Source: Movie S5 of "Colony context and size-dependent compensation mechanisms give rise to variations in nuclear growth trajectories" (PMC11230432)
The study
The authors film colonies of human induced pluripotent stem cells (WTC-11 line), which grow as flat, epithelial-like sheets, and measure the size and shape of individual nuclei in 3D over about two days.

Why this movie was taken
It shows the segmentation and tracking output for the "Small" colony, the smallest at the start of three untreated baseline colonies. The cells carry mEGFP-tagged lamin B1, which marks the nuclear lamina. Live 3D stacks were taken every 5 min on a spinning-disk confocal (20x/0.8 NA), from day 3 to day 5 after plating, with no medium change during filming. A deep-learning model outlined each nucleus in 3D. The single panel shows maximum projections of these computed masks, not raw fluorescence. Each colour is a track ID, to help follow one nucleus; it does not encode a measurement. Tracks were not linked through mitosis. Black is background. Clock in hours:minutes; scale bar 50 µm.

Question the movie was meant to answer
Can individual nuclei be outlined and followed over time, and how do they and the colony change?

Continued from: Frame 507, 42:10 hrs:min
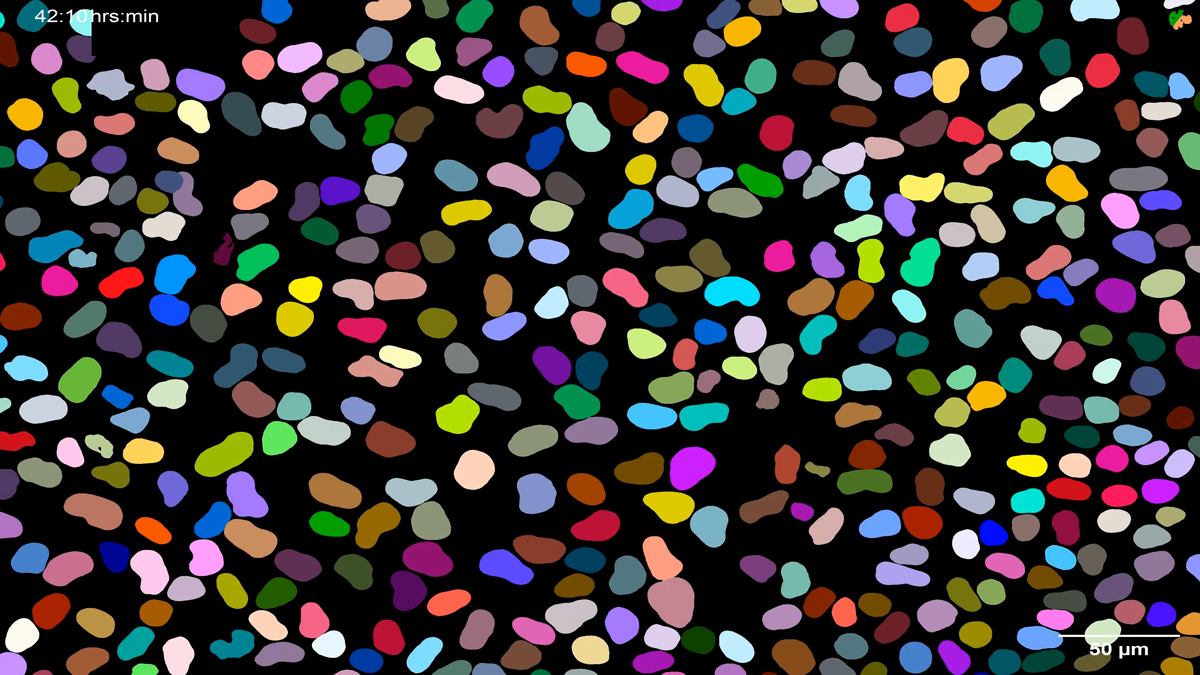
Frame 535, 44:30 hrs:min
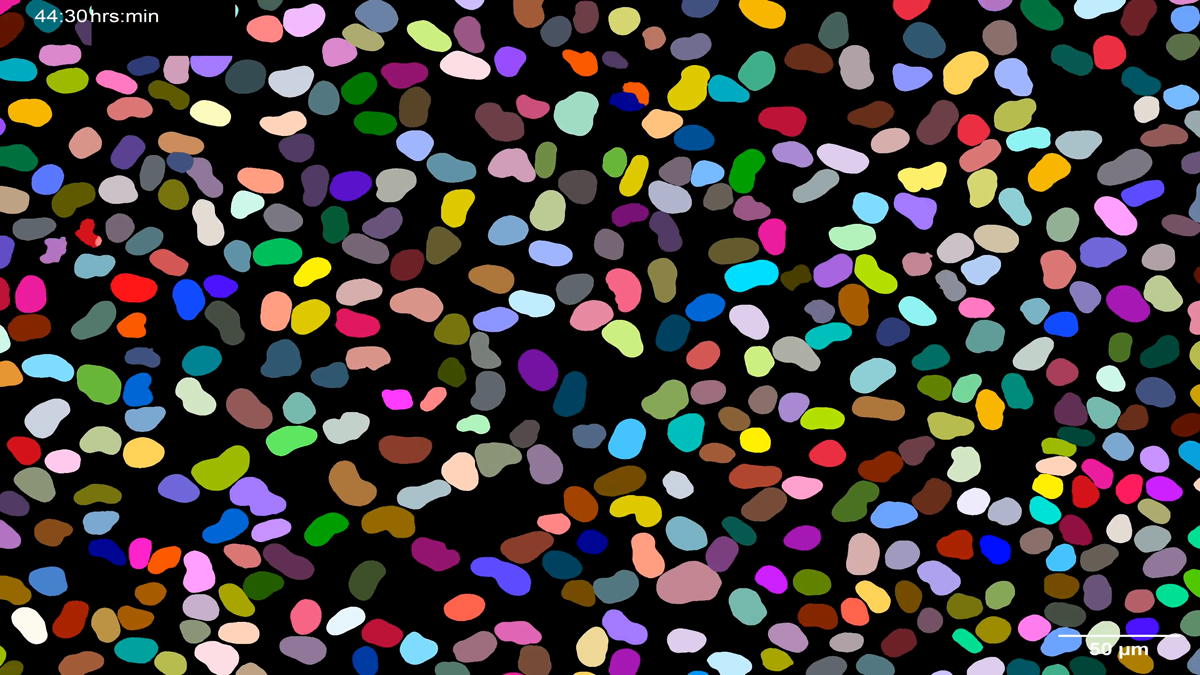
The colony keeps multiplying, and the dark lower-centre gap is now largely filled by newborn nuclei. At least six small masks emerge there by 42:55 and persist, supporting the suspicion that the gap partly held mitotic cells with dispersed lamina. Several then enlarge: one goes from about 12 by 6 to 12 by 10 µm, as expected of early import and envelope growth, or turning.

New divisions follow. One large nucleus in the centre is intact at 43:20, has no mask by 43:45, and gives way by 44:30 to two small nuclei about 20 µm apart. Another, toward the upper right, vanishes by 43:20; ragged masks at 43:45 become two nuclei by 44:05, favouring reassembly over death.

A very large lower-centre nucleus instead elongates from about 20 to 27 µm without breaking up. It has been one track since it appeared as a small newborn at 19:05, growing steadily to about 370 µm² over 25 h, well past the typical cycle of about 15 h. A missed division or arrest is therefore likelier than a merged mask, though flattening adds to its outline.

Some central nuclei move 10–14 µm down and left, while the crowded far-right group packs closer, suggesting local rearrangement rather than uniform spreading.

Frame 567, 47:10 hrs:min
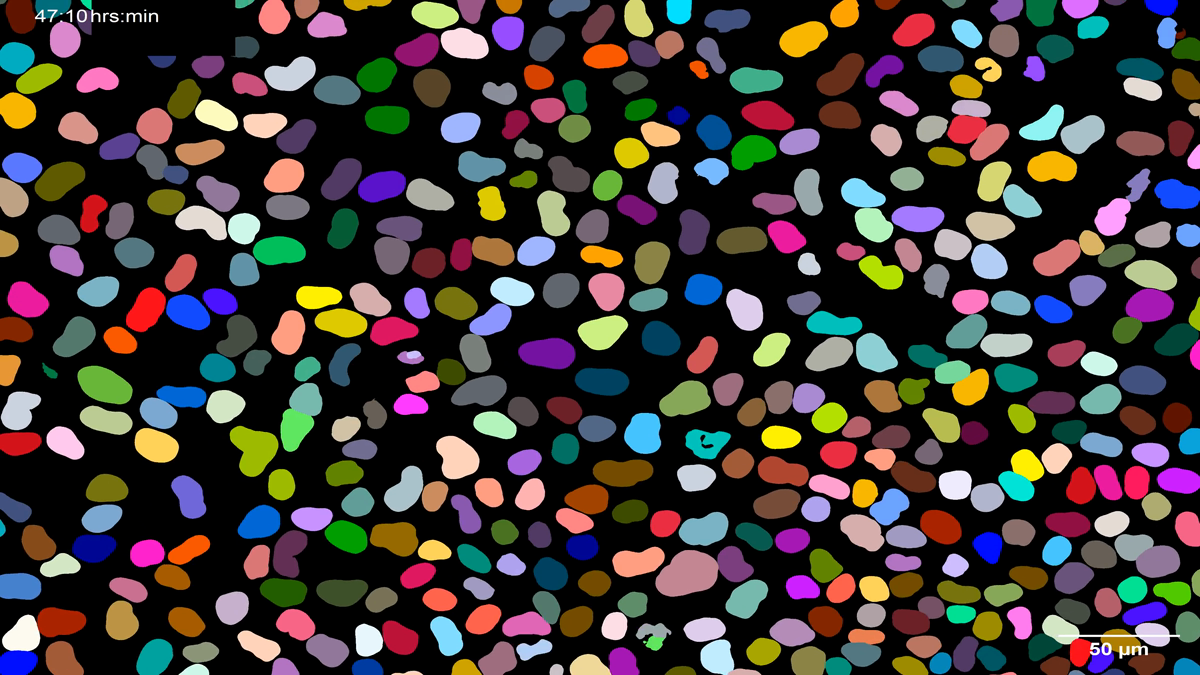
The left-centre of the colony is now in a cluster of divisions, and many of the dark patches opening there are cells between lamina loss and reassembly. One large nucleus turns ragged at 44:55, has no mask at 45:25, and two small nuclei replace it by 45:50; they persist and separate from about 16 to 21 µm. Two neighbours follow at staggered times, ragged at 45:50 and 46:15, each absent in the next view and replaced by small pairs. At least two more large nuclei there have lost their masks by 47:10, one after an hour of notching, with outcomes unseen. The paired raw recording shows ring-shaped lamin clouds here, as expected of mitosis, but brightfield also shows a patch of granular debris in the middle, so some broken masks may be dying cells.

An earlier newborn enlarges from about 13 by 7 to 17 by 10 µm, as expected of interphase import and envelope growth, or flattening. The very large lower-centre nucleus stays smooth at about 25 µm, so it has neither divided nor clearly grown.

On the right, some cells move 12–15 µm inward from the crowded group while their outer neighbours barely shift. Packing does not ease, because new nuclei keep appearing: neighbours there stand slightly closer than before.

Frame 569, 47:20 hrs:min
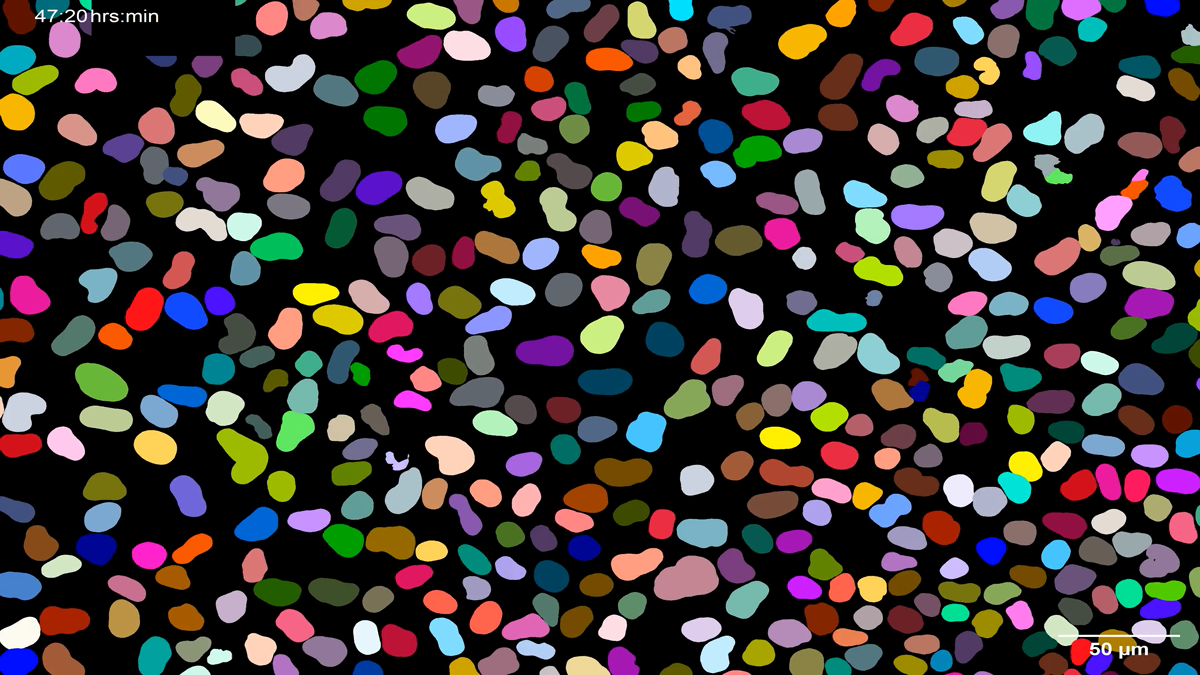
Several cells cross mitotic entry or exit within these ten minutes, while the sheet barely moves (mostly under 2 µm). On the right, a nucleus with a holed mask shrinks to specks by 47:15 and is gone by 47:20. A smooth upper-right one turns ragged, then becomes fragments, as does a notched right-centre one. Lower-right and left-centre nuclei turn ragged and vanish. In cycling cells generally, CDK1 phosphorylates lamins and disassembles the lamina within minutes. These changes fit that, though without daughters yet, mitosis is only probable.

Reassembly is equally quick. In the left-centre, a sliver and its partner become two clear nuclei about 20 µm apart. Nearby, two more small masks emerge about 20 µm apart, probably daughters of a cell that had lost its mask. In the upper centre, two small masks also persist about 20 µm apart.

The giant lower-centre nucleus is unchanged and ends undivided. Most other nuclei stay stable, so growth takes far longer than these transitions.

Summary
Human iPS cells form a spreading sheet whose nuclei enlarge through interphase, probably by protein import and envelope growth, and disperse their lamina at mitosis. The colony begins as a compact island of about 180 nuclei, 225 µm wide (00:00). Its cycles are partly in step: births surge at 04:00–06:00, again at 18:00–22:00, and weakly from about 31:00, while nuclei tracked from birth to mitosis take about 15 h. The sheet first crowds, reaching about 250 nuclei by 06:00, while turning clockwise. It then turns back and spreads to 320 µm by 12:00 and 440 µm by 17:20. Cells reach the left field edge by 20:10, so later counts cover only part of the colony.

After a pause on the right at 20:10–22:40, edges advance in local bouts, up to about 20 µm/h, while the middle stretches. Spreading fades by about 35:00, and the sheet then mainly shears and repacks. At division a mask typically turns ragged, vanishes, and is replaced within 30–50 minutes by two small nuclei about 15–28 µm apart. Edge crawling, junctional pulling and crowding probably drive the rearrangements, but none is seen directly.

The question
Largely yes for interphase nuclei: most masks are smooth and separate, even in the crowded field at 38:00, and many tracks last a whole cycle. Masks fragment or vanish around division, and daughters need new tracks, so lineages are inferred from position. Late in the movie, paired brightfield shows granular debris, so a ragged mask alone does not separate mitosis from death.

Colony change is clear from 00:00 to 17:20; afterward the sheet outgrows the view. Outlines alone mix growth with flattening. In the height- and volume-coloured movies of what appears to be the same colony (labelled Medium), median height falls from about 8 µm (06:00) to 5 µm (30:30), whereas median volume dips after each division wave and recovers. So individual nuclei grow within each cycle, while the long-term increase in outline comes largely from flattening.

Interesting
1. A nucleus born at 01:10 enlarges for over 32 h, about two cycles, to roughly 420 µm². It then divides slowly (about 80 minutes) into two oversized daughters at 35:10, and both crumple and disappear at 40:35–41:00. Another, tracked since 19:05, ends undivided at about 370 µm². Skipped division with polyploidy is plausible (moderate-to-high confidence in the single tracks, moderate in polyploidy and in the daughters' death). Test with DNA content, chromosome counts, and cell-cycle and caspase reporters.

2. Divisions recur in waves about 15 h apart, weakening each time, and nearby cells divide within an hour of each other about 10% more often than expected when division times are shuffled. Shared ancestry or common timing after plating could align cycles; the fastest stretching coincides with few births, which argues against stretch (moderate confidence in the waves, low in the cause). Test with lineage linking, the other colonies, and controlled stretch.

3. The sheet reverses its turning near 06:00, and opposite edges later advance in separate bouts while inner cells shear. Local traction and junctional coupling could coordinate this (high confidence in the motion, low in mechanism). Test with velocity maps, traction microscopy, and E-cadherin or myosin inhibition.

